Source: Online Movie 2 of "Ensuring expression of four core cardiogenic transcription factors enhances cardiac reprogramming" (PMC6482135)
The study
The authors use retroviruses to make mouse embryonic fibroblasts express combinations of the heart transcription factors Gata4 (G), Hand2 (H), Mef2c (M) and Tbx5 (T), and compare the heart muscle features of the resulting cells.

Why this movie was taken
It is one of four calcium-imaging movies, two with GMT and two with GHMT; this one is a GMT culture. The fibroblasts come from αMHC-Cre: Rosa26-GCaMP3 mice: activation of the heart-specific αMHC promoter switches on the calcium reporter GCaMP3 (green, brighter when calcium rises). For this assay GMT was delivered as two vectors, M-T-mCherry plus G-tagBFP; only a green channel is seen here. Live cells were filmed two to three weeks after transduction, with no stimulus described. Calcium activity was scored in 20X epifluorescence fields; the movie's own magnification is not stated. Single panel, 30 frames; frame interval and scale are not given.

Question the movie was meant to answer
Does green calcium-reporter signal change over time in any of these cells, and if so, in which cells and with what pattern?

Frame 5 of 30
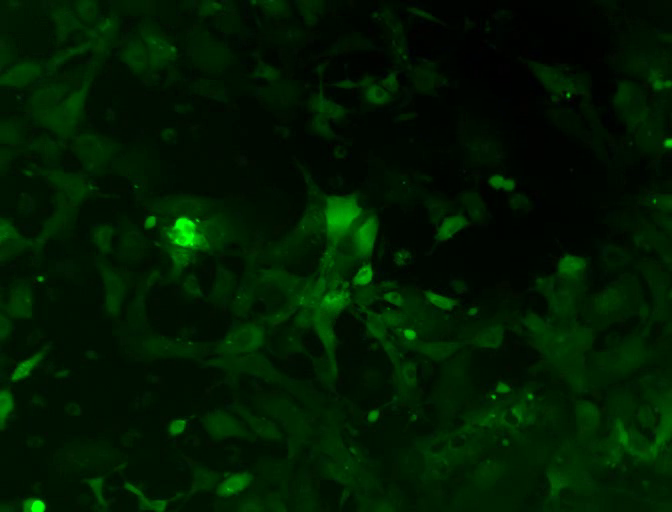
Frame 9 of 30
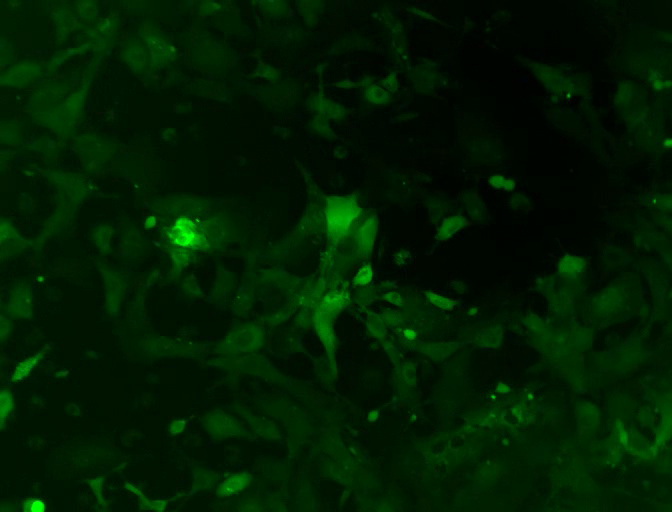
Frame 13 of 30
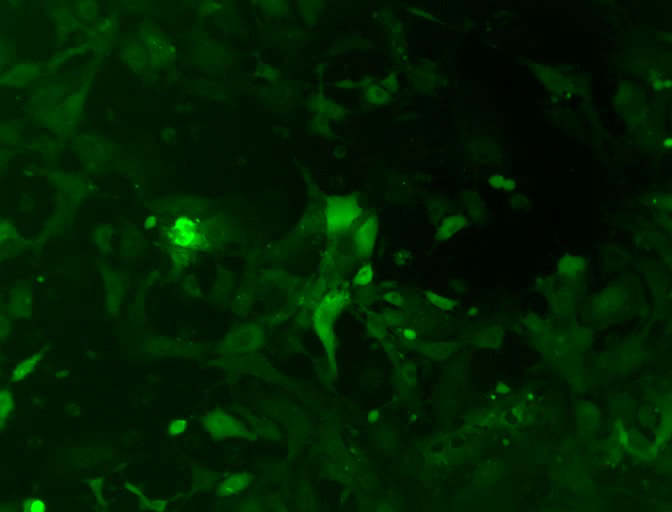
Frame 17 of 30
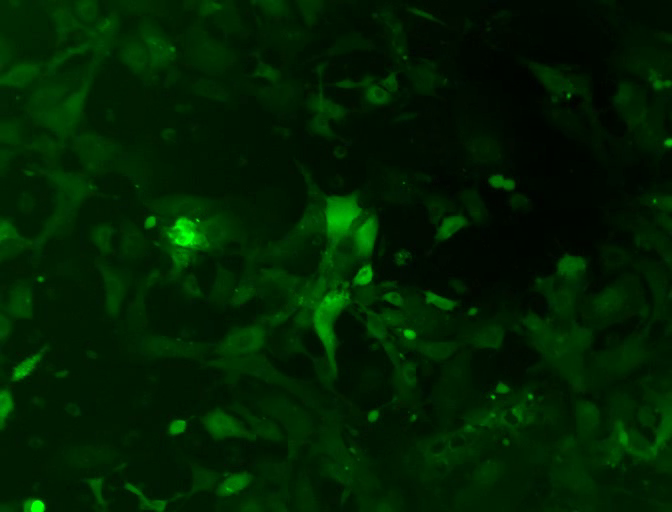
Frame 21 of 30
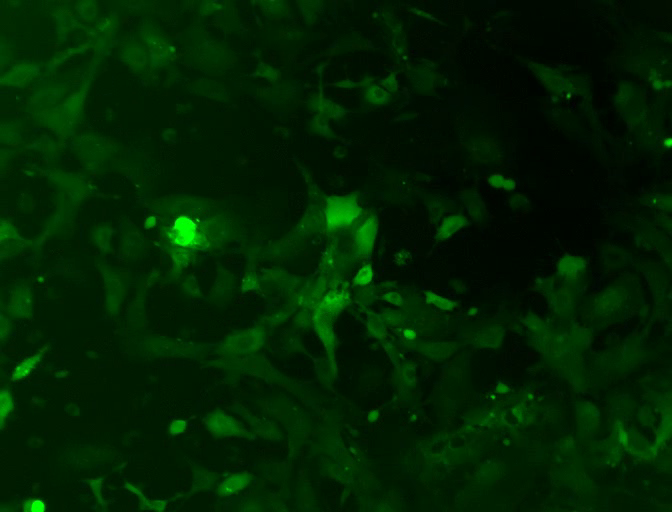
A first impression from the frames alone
Calcium events and cell retraction share a time scale, which suggests slow, non-cardiac calcium waves. Seen: one cell brightens first at its lower end (frame 5), fills at frame 6, is still high at frame 7 and is down by frame 8. The small cell withdraws, rounds up and loses its trailing strand within about 12 frames. Known: fibroblast tail retraction usually takes minutes or more, while a cardiac transient fills a cell in milliseconds and decays in about a second. Inference: if retraction here is ordinary, frames are many seconds apart. The multi-frame, end-first rise is then a slow IP3-type or regenerative wave rather than an action-potential transient, and a reporter-positive oscillator would not by itself indicate a myocyte-like cell. Cutting against this, the frames could come from separate short bursts, or retraction could be unusually abrupt.

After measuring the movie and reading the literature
End-first calcium rise in one reprogrammed-culture cell
One cell in a culture being turned toward heart muscle lights up with calcium from one end over three frames, but the movie has no clock and no drug tests, so it cannot be called slow or non-cardiac.

The deciding tests could not be run: no frame interval was available, and there is no fast imaging or blocker. A field-wide test for travelling events came out negative in 4 of 4 calcium movies. The claim is therefore kept to one cell.

What is seen: in the lower-right cell, calcium signal begins at the lower tip at frame 5, fills the cell at 6, stays high at 7 and is gone at 8, once in 30 frames. Drift and copied frames do not explain it. A small cell nearby lets go near frame 16, moves fast, then slows, and is still moving at frame 30. Three frames against fifteen or more is not a shared time scale.

Is the event typical? Not as measured. In this movie 13 of 36 events last 2-5 frames, as in shuffled frames (11.9), and 3 move, as in shuffled frames (3.6). The excess of lit frames in a row is explained by the retracting cell and cell B; without both it is p = 0.18. Movie 3 (GHMT) has one site where order is present: the lower part fires 5 times and the middle follows one frame later in 3, never the reverse (p = 0.005, chosen after viewing). But the upper end is partly lit early in all three, so this may be two cells or two fronts. Another cell in that movie lights at three sites within single frames. Movie 4 frames look independent.

What is untested is cause. The first reader's step to slow, IP3-type, non-cardiac waves depends on retraction taking minutes. Mesenchymal tail retraction is described as abrupt, and wave speeds quoted for ordinary cells, with an assumed pixel size, fit frames about a second apart. That check assumes its answer and dates nothing. Ryanodine-receptor release in an immature cell, or an ordinary transient caught on its upstroke, would look alike. In another protocol, beating reprogrammed cells had nifedipine-sensitive transients.

The paper counts flashing cells in Fig. 4E and calls these movies spontaneous oscillation; its text passages, Methods, Fig. 4, supplement text and Fig. S6 give no trace, interval or wave. The nearest paper, from the same group, scores flashing the same way.

What is left is a modest caution: flashes differ in spatial pattern in the few cells examined, and nothing here shows which are cardiac. The original interpretation is neither supported nor excluded.

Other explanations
1) IP3-type slow wave in a cell that is not myocyte-like (first reader). For: end-first, three frames, single event. Against: no clock, no blockers, 1 event only. About 25%.
2) Ryanodine-receptor or mixed regenerative release in an immature cell. For: would look the same (established knowledge). Against: equally untested. About 30%.
3) Ordinary transient caught on its upstroke at a short frame interval. For: a large cell in Movie 3 lights at 3 of 3 sites in single frames 7, 13 and 17 and is back next frame. Against: retraction would then take seconds. About 20%.
4) Separate beats sampled by chance. For: event counts and moving-event counts match shuffled frames in the main movie; near-alternating tapered cell; Movie 4 adjacency at chance (p = 0.32). Against: cell B's consecutive frames (p = 0.007, post hoc). About 20%.
5) Compression or copied frames. Against: 90% of pixels change between frames 6 and 7. About 5%.

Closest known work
Nearest paper opened: PMC6800441, same group and reporter, cells scored as flashing, movies posted; the passages retrieved contain no wave or timing analysis. PMC3935923 (opened): TnT-GCaMP5 in reprogrammed fibroblasts, flashing cells counted from 10 s movies; different reporter, stated filming time. PMC4579788 (opened): spontaneous Fura-2 transients in beating reprogrammed cells, frequency lowered by nifedipine; selected beating cells, other protocol; cuts against a non-cardiac default. PMC4300085 (opened): quotes 15-40 um/s pole-to-pole waves in ordinary cells. PMC10881163 (opened): mesenchymal tail retraction is abrupt. PMC2919844 could not be opened. PMC4575154 (no matching passages) and PMC13448802 (commentary) did not help. What is left as new is small: one end-first event in a GMT culture and one ordered site in a GHMT culture. Absence from print was tested only by 10 searches.

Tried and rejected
Earlier claim of one band wave repeating in a fixed direction: narrowed to 3 of 5 firings, with the upper end partly lit early. Earlier site-based clustering had non-independent sites and, in the main movie, counted the moving cell; replaced by whole-frame shuffles. Adjacency by shuffle: main p < 0.01, Movie 1 p = 0.22, Movie 3 p < 0.01, Movie 4 p = 0.32; Movie 3 stays at p = 0.001 without the band, so its frames are not independent overall, but slow motion or brightness change there was not separated from calcium. Multi-frame event counts: p = 0.33, 0.23, 0.03, 0.10; moving events: p = 0.70, 0.25, 0.58, 0.18 for main and Movies 1, 3, 4. The moving-event test may be weak: many cells flash often, and no implanted wave was used to measure its power. Contraction as a clock: sub-pixel shifts, not evidence. Movies 5 and 7: one crop each, only sub-pixel shifts, so no beating control.

